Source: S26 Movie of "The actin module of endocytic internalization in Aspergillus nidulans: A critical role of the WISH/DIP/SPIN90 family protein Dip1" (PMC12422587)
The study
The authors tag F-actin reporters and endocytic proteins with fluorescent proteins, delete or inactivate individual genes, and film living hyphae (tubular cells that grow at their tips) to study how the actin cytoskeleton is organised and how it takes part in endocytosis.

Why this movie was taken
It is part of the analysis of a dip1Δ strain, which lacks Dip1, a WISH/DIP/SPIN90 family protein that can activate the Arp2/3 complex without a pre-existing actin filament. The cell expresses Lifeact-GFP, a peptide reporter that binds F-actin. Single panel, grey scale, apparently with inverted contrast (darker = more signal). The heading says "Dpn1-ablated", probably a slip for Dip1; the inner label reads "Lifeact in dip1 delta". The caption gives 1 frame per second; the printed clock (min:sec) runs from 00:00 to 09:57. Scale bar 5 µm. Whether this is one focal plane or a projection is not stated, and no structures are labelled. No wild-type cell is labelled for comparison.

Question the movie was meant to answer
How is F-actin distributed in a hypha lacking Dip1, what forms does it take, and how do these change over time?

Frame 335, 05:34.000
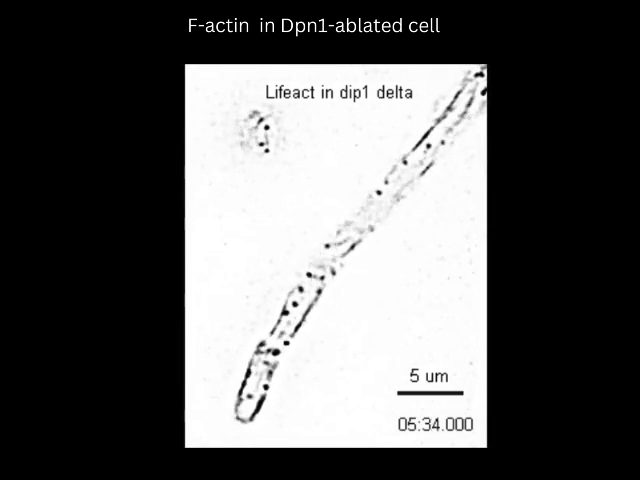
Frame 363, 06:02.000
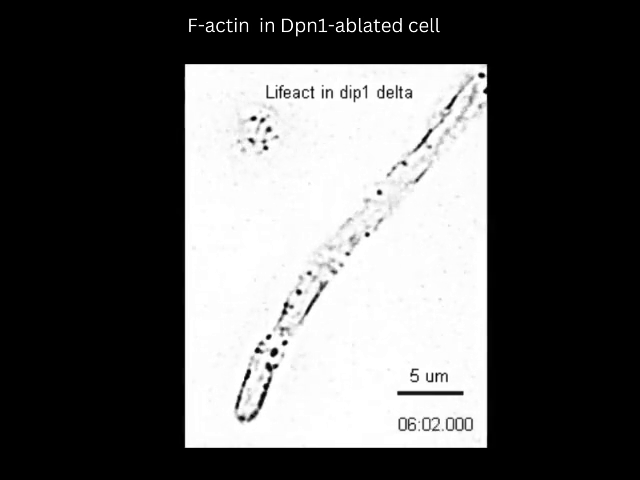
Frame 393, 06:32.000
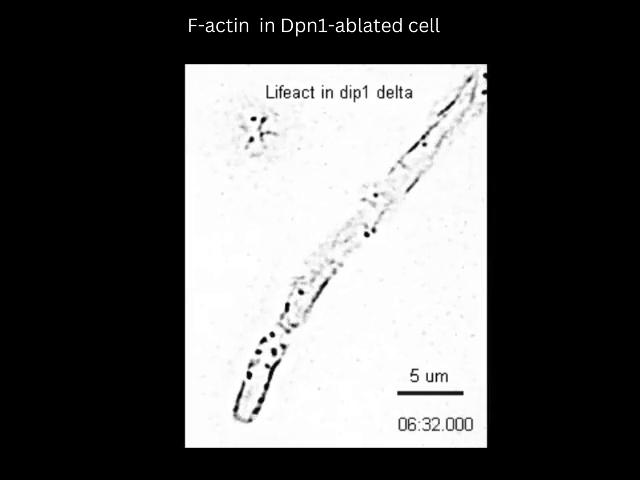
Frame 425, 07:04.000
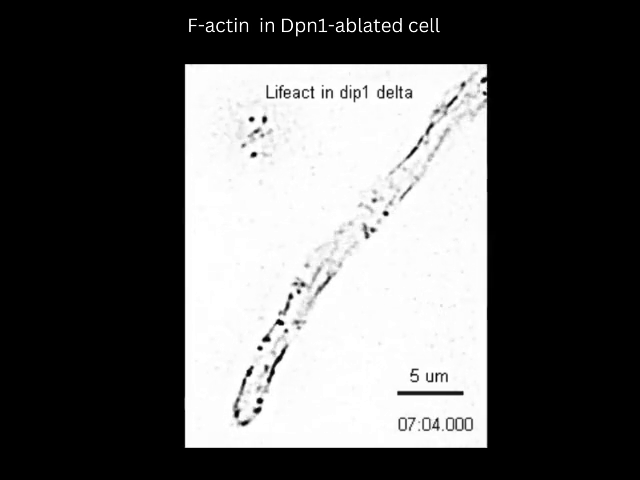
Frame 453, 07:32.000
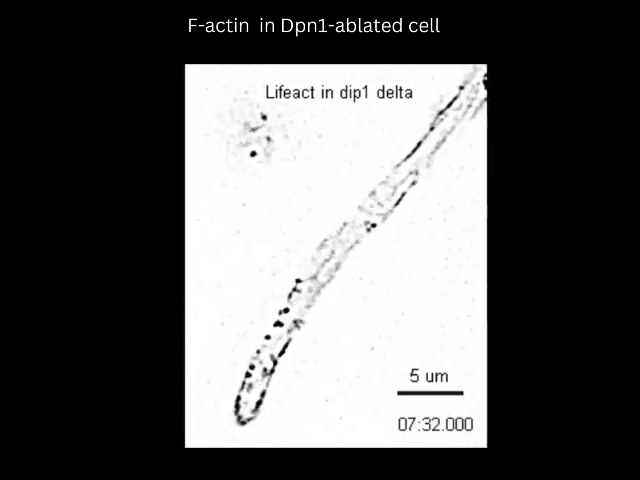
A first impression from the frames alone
Detached bundles shorten from their tipward end while the rear end nearly stops, so they do not simply slide back. Seen: on this flank the first bundle shortens from roughly 4-5 µm (05:24) to about 2.5 µm (06:32). Its front retreats by about 2 µm but its rear moves by only about 0.5 µm, and what remains looks denser. The second bundle slides back until about 07:24. Its rear then holds nearly the same cortical position to about 08:39 while the front keeps receding and the bundle breaks into spots. Distances are estimated by eye. This revises the earlier reading of rigid rearward flow. Established: formin-made hyphal cables are generally thought to have barbed ends toward the tip. Inference: loss is concentrated at the end expected to be barbed, perhaps once it is freed from the apical formin. Alternatively, the bundle contracts or compacts toward a rear anchor. Simple treadmilling would predict loss mainly at the rear.

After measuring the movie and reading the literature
One drifting actin bundle squeezes, then fades
In one hypha of a fungus lacking Dip1, one actin bundle drifting away from the tip shortened mainly because its tipward part caught up with a nearly halted rear part before it faded, but other bundles in the same cell did not repeat this, and the paper already describes drifting pieces that shrink at the tipward end.

The claim does not generalise. Only three bundles in this single cell have two measurable ends. Two shorten from the tipward side; one slides almost as a unit. The compaction described below was seen in one of the three. No other movie gave a two-ended measurement, and marker, bleaching and z-stack tests cannot be run here.

For the first bundle the geometry is right. From frame 329 to 393 its tipward end moved 2.6 µm and its rear 1.1 µm; from 345 the rear moved 0.5 µm. The second bundle's rear stalls near 07:23, but its front becomes spots that may be endocytic patches, so tipward loss there is not established.

The reader favoured loss at the barbed end. In the first bundle's first phase that fits poorly. An eroding bundle should have a still interior, yet at frames 352-368 texture about 1 µm behind the front moves near the front's speed and slows toward the rear. Simulated erosion gave nearly zero, simulated sliding the right value. The kymograph shows a later streak running into an earlier one. Signal fell only about 7% in a fixed window from frame 337 to 385, while thresholded length fell by about a third. Compaction, the reader's alternative, is the better account. Some measurements disagree: interior speeds are inconsistent at frames 345, 376 and 392, and the bundle sum depends on threshold. Later the bundle fades; its profile broadens slightly at the very end, so focus loss is possible there.

An earlier bundle on the same flank, frames 25-55, shortens from the tipward side while its signal more than halves. That supports end loss, as the source paper describes.

The paper reports wild-type pieces that drift back and shrink at the trailing end, and uses tip-proximal loss in srv2Δ to reject treadmilling. It gives no end-by-end measurement for dip1Δ; Fig 15, S9 and S10 were checked. Earlier A. nidulans work describes cable shrinkage and splitting.

The clock is doubtful. Patches persist about eight times more frames here than in 1-fps S25, and 600 frames is typical of the authors' 5-fps recordings. Slow dynamics from Lifeact remain possible. Speeds are therefore given per frame; comparisons between the two ends are unaffected.

What is seen is a single bundle converging on its own rear. Its cause, polarity and anchoring are untested.

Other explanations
A. Loss at the tipward, presumed barbed, end from the start (the reader's lead inference; the paper's reading for worms). For: trailing-end shrinkage in the paper; the right-flank bundle at frames 25-55 shortens with falling signal. Against in bundle 1 phase 1: moving interior, little signal loss. About 20-25% for that phase; the best account of the early bundle and a good one for phase 2.
B. Contraction toward a rear anchor. For: speed gradient; rears stop near persistent spots. Against: two visible streaks; no motor or anchor marked. About 25%.
C. Rigid sliding. Excluded for bundle 1 (under 5%), but it describes the right-flank bundle at frames 280-340, so the reader's title is not general.
D. Treadmilling with barbed ends tipward. Predicts a static interior; under 5% for bundle 1 phase 1.
E. Front leaving focus. About 10% in phase 1; about 30% for frames 420-433, where the profile broadens.
F. Patches explain the stationary spots of bundle 2; about 50% after frame 480. S9E Fig shows patches formed on or captured by a filament.
G. Clock error. Patch images decorrelate to half in about 15-20 frames here and about 2 frames in 1-fps S25; Methods describe 600-900 frames at 5 fps; dip1Δ patch lifetime is 23 s. About 65% likely. Against: the caption says 1 fps; Methods also say 1 fps was used for some long-lived mutant patches; S25 differs in zoom; high Lifeact slows cables to about 0.1 µm/s. Relative end motions are unaffected.

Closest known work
PMC12422587 (source, opened) is nearest: basipetal pieces shrinking at the trailing end in wild type and srv2Δ, and the case against treadmilling. What is left as new: in one dip1Δ bundle, shortening begins with converging material and a stalled rear.
PMC4860496 (opened): A. nidulans cables elongate and shrink, slower with high Lifeact; photoconverted tropomyosin moves away from the tip; long cables occasionally split and the rear piece moves back. No compaction in passages read.
PMC7098657 (opened by keyword): Magnaporthe fimbrin; no matching behaviour in passages read.
PMC8233038 and PMC2605553 (openings only): decelerating yeast cable extension; retrograde flow with disassembly in fission yeast.

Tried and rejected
Compaction as a general behaviour: tested on four other bundles of this cell; two measurable, neither compacts, two unscorable. Local velocities for bundle 2 were inconsistent among static patches. Automated patch lifetimes were threshold-dependent and failed in S25, replaced by decorrelation. Cable speeds by cross-correlation in S25 and on the S26 apical flanks were swamped by static signal, so the clock argument does not use them. Strict signal conservation: not upheld; the fixed-window sum falls about 7%. Literature searches 27 and 34 gave no closer match.

